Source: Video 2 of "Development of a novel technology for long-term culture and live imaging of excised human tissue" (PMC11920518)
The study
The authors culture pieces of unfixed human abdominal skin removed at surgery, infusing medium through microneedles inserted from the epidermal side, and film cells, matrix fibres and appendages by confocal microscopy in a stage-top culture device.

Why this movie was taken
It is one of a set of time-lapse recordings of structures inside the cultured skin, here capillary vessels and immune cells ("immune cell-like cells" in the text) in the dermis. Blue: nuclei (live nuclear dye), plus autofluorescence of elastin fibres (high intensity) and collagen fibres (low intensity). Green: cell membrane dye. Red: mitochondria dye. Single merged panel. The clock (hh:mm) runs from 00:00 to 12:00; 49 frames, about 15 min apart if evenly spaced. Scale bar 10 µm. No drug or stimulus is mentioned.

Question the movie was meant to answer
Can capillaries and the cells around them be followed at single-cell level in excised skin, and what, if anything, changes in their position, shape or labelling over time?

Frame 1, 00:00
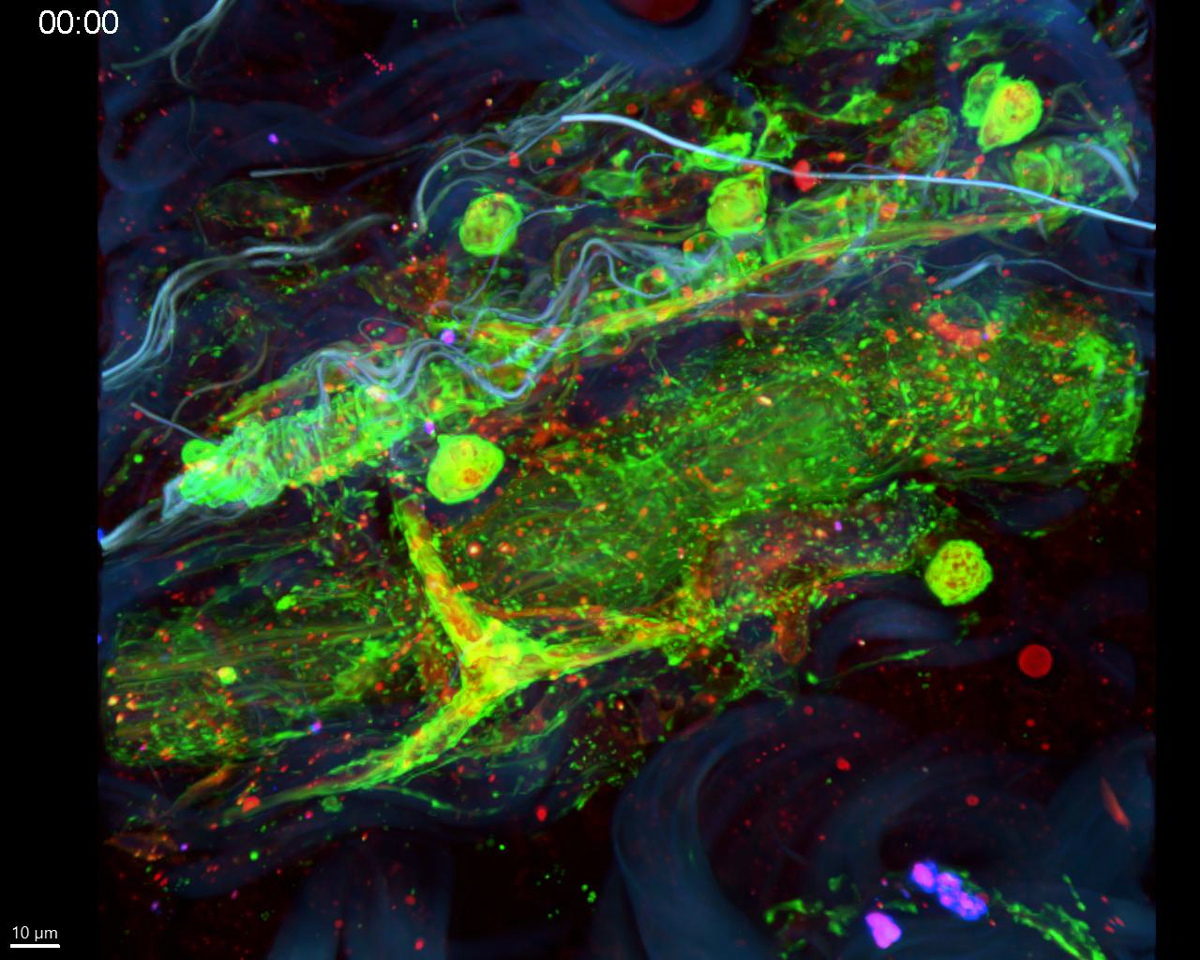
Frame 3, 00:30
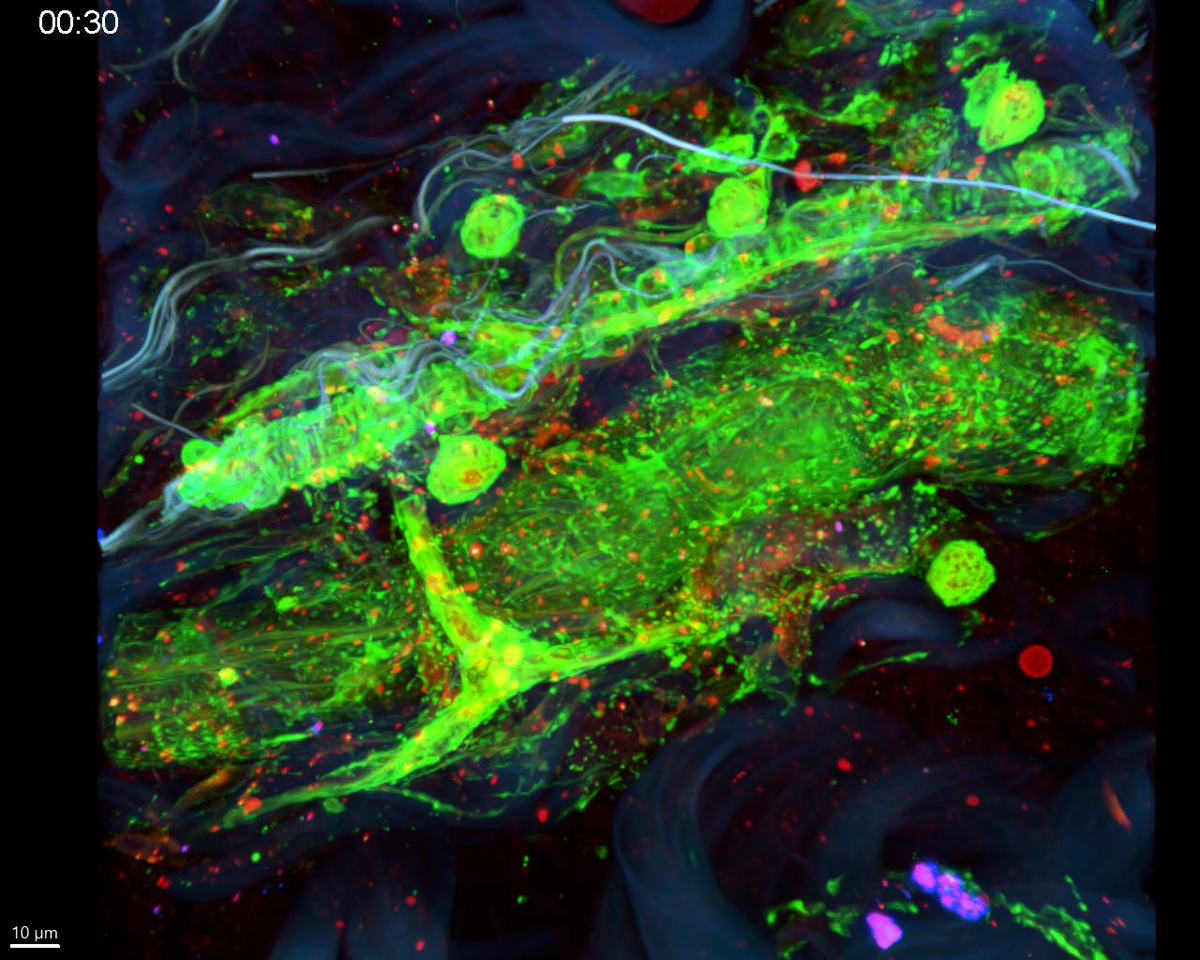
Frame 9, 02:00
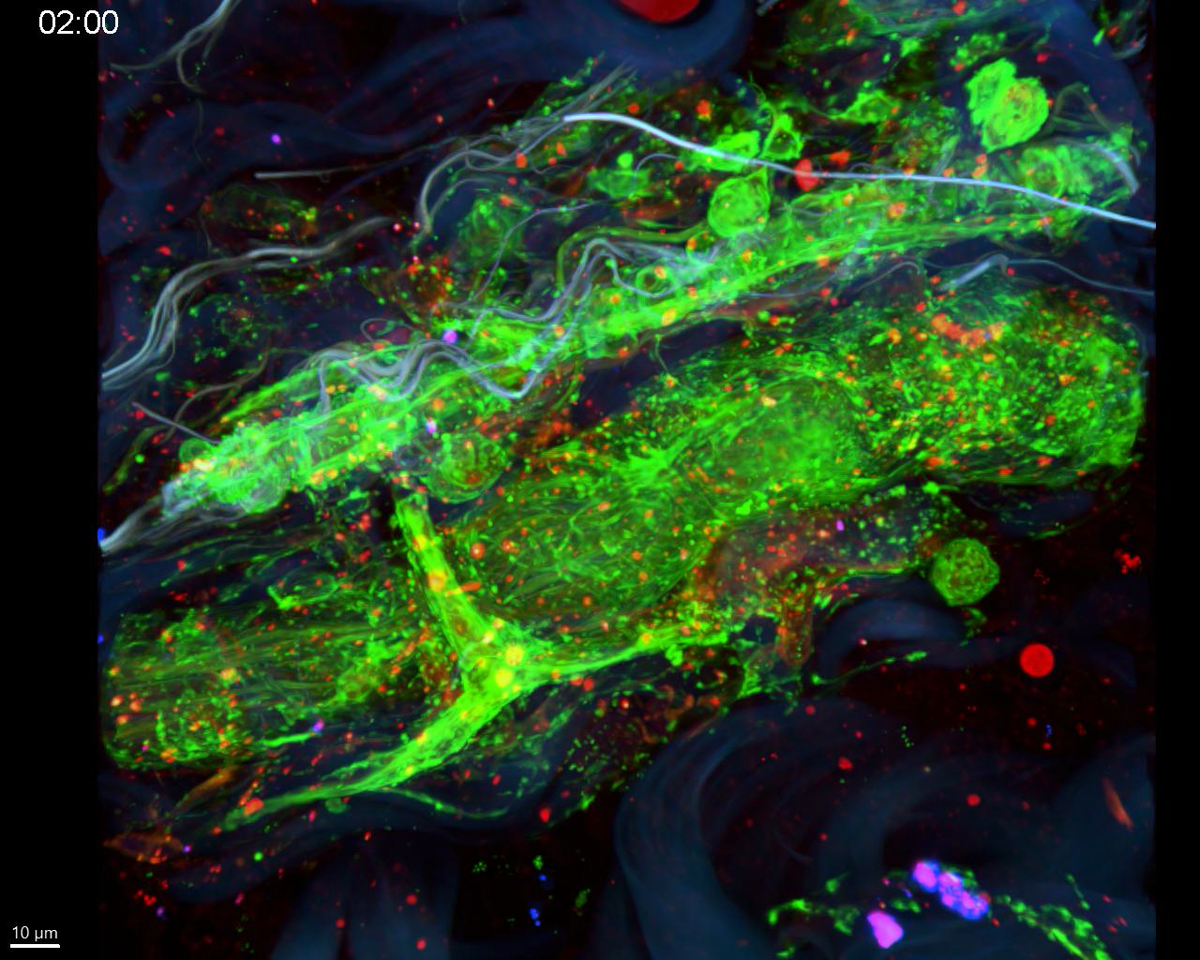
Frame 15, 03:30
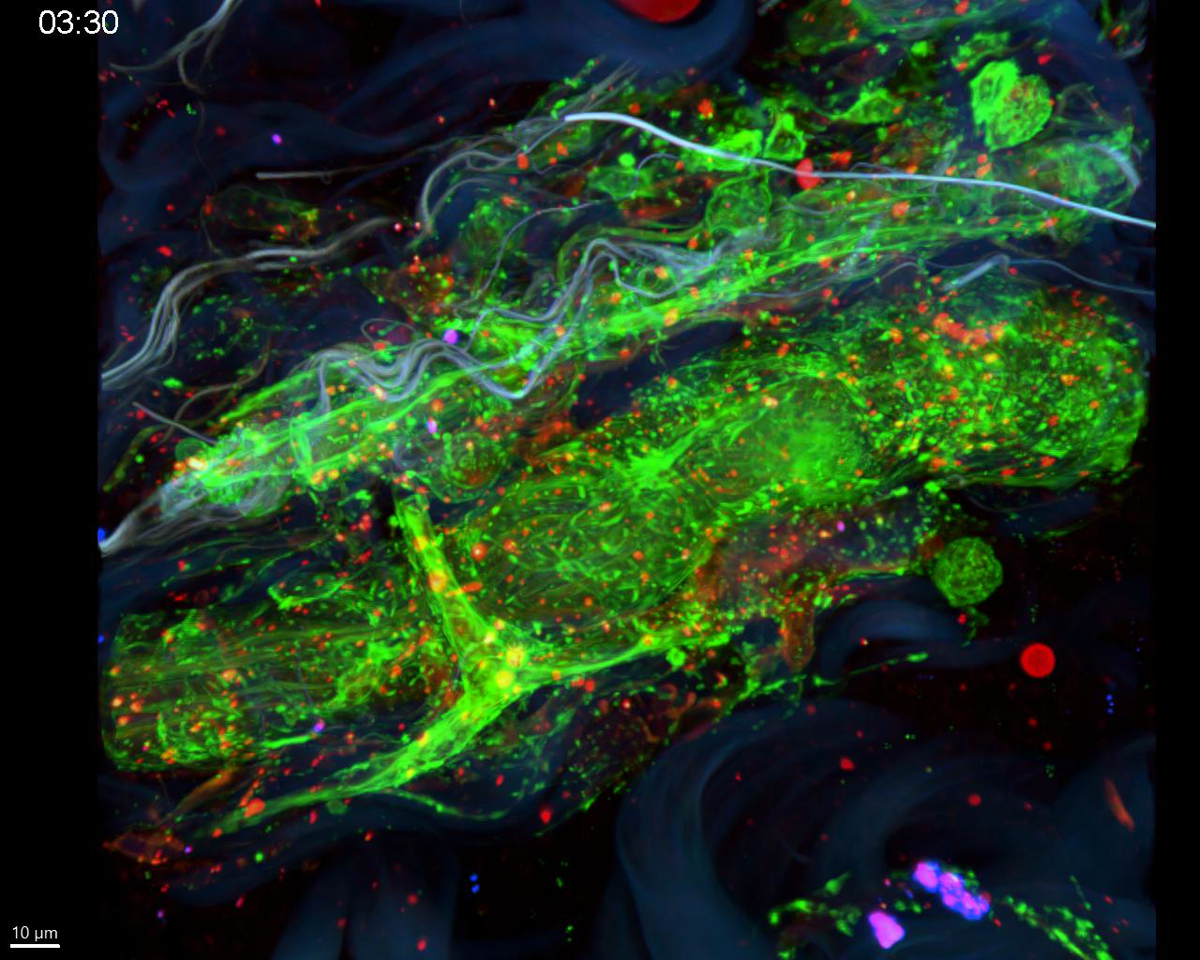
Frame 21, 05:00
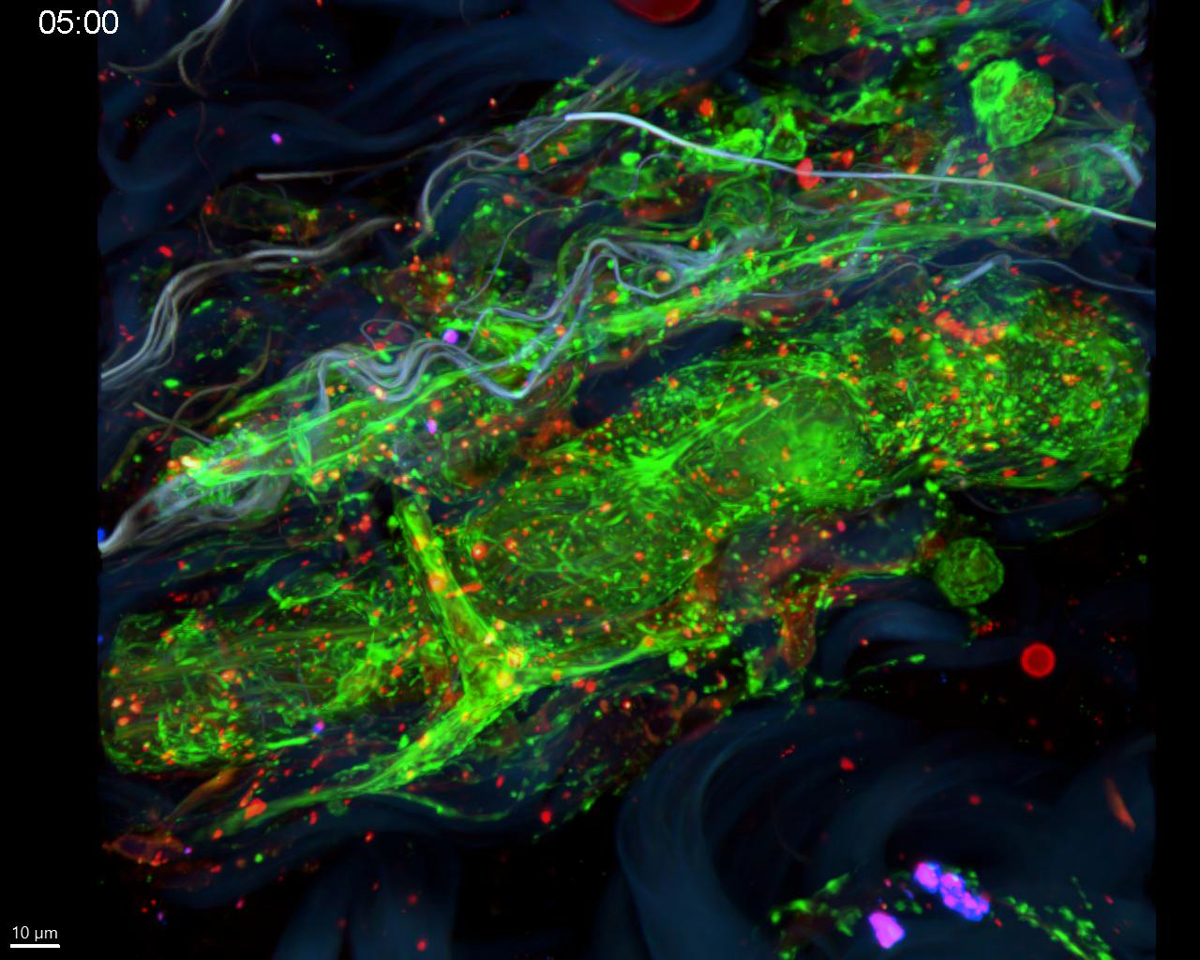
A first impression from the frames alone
Star-shaped membrane focus forms in the larger tube where two bulges meet, and then stays fixed. Seen: at 00:00 this site has only faint streaks. By about 01:00 a bright focus with radiating strands has appeared, it is strong by 02:00-03:30, and it stays at the same spot to 12:00 while rounded cells and mural rings lose the same dye. This is local gain against a background of loss. Inference: its position between two bulges could mark a valve or commissure of a lymphatic precollector, cell processes retracting onto a junction, or the foot of a cell attached to the wall. Slow dye entry into a structure already there remains the simplest alternative. The background does not mention such a focus.

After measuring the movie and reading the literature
Star on vessel wall brightens, not newly formed
In one film of a vessel in cultured human skin, a star-shaped patch that seems to appear in the first hour is already there dimly in the first frame; it brightens mostly along with the rest of the vessel and then keeps its membrane stain while its surroundings fade.

No depth planes, dye-equilibrated control or cell markers exist for this movie, so the cause of the brightening and the identity of the structure are untested. The count is one focus in one vessel.

The first reader saw a star-shaped membrane focus form in the first hour and then stay put. The object is real and lasting; that it forms is not supported. Its centre rises from 147 to 220 grey levels between 00:00 and 01:00 and then stays near 225-236. With each frame shown at its own contrast, the first frame already has the central bar and two of four arms. The site is then brighter than 98.6% of the tube, and its pattern predicts the 03:30 pattern about as well as eight control sites predict theirs (0.70; controls 0.43-0.76). All four other tube areas measured brighten in the same hour: x1.30 for the median tube point, x1.42 at the focus, whose gain relative to its surroundings is ordinary (72nd percentile). "Local gain against a background of loss" is therefore wrong for the first hour.

Afterwards the focus holds while the tube declines, at the 92nd-95th percentile for retention, and both rounded cells measured fall below a fifth of their 01:00 signal. Partial saturation flattens this curve.

Texture tracking finds no net inflow in any of four periods, and recovers an injected 4% contraction as 3.5%. It cannot exclude movement of a single strand.

Several measurements speak against a purely static structure. The brightest point shifts about 25 px, roughly 5 µm, between frames 1 and 3. The north-east arm's excess signal grows from 47 to 111 between 01:00 and 08:00, and its fine structure sharpens more than 97% of tube points; but until 03:30 its peak lies at the edge of the search window, so sideways movement or a neighbouring strand may contribute. None of four other movies shows a first-hour rise in its bright areas, which weakens slow dye entry as the cause and leaves optical settling open.

The best account is a pre-existing stellate cell or fold, revealed by general brightening and left conspicuous by fading around it. Ten repeated images leave 39 distinct time points. A lymphatic valve is only a guess: human dermal pre-collectors have valves (PMC12584878), but no leaflet is resolved here. The paper does not describe the focus in the passages read, the supplement, or any of its four figures. What remains is one unidentified structure that keeps its dye longer than most of its vessel.

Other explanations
1. New focus formed by retraction or membrane inflow (about 10%). For: brightest point shifts f1 to f3; NE strand grows; surround falls while core holds. Against: pattern correlation 0.70 with f1; no net convergence; green summed within 80 px rises 2.04 to 2.76 million f1 to f5, so the first-hour gain is not local redistribution.
2. Slow remodelling of the NE arm on an existing structure, 1-8 h (about 30%; compatible with the best explanation). For: excess 47 to 111. Against: 1 of 4 arms only; W falls, SE and SW do not grow steadily; peak position at the window edge until f15; saturation; loss of haze sharpens strands.
3. Lymphatic valve or commissure as identity (about 10%). For: apparent narrowing; human dermal pre-collectors contain valves. Against: no marker, no depth, no leaflet resolved; the paper calls the vessels capillaries.
4. Projection of unrelated strands at different depths (about 20%). Not testable in a projection.
5. Focus change (about 15%). For: about 4 px lateral drift in the first hours, and no similar rise in other movies. Against: smooth gain, and the focus barely changes in frames 7, 27, 38 and 45 where other areas dip.

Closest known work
PMC12584878 (nearest; opened in passages): human dermal pre-collectors contain intraluminal valves. Same: human skin, possible valve site. Differs: immunostained 3D imaging and sequencing, no living dye change; our vessel is unidentified.
PMC12648505 (opened in passages): valves within and at the base of skin lymphatic capillaries; same caveat.
PMC12415625 (opened in passages): membrane probes internalise over hours; CellMask bleaches over 50 frames. Same: dye class and fading. Differs: cell lines, no retained stellate structure.
PMC5699187, PMC10915029, PMC4726360: seen in search only, not opened.
Left as new: one unidentified wall structure that retains dye longer than most of its vessel; not a new process.

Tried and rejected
Net inflow: none, with an injected contraction recovered; a first version crashed on a library option and was rewritten. Redistribution by radial sums: the total rises with the core in the first hour. Uniqueness of first-hour gain: not extreme (72nd-88th percentile); the largest relative gains cluster near mask edges, probably edge effects. Same first-hour rise in other movies: 0 of 4, with a selection bias towards loss. NE-arm growth as proof of remodelling: rejected as proof because the peak lies at the search-window edge until f15. Valve identity: not testable.

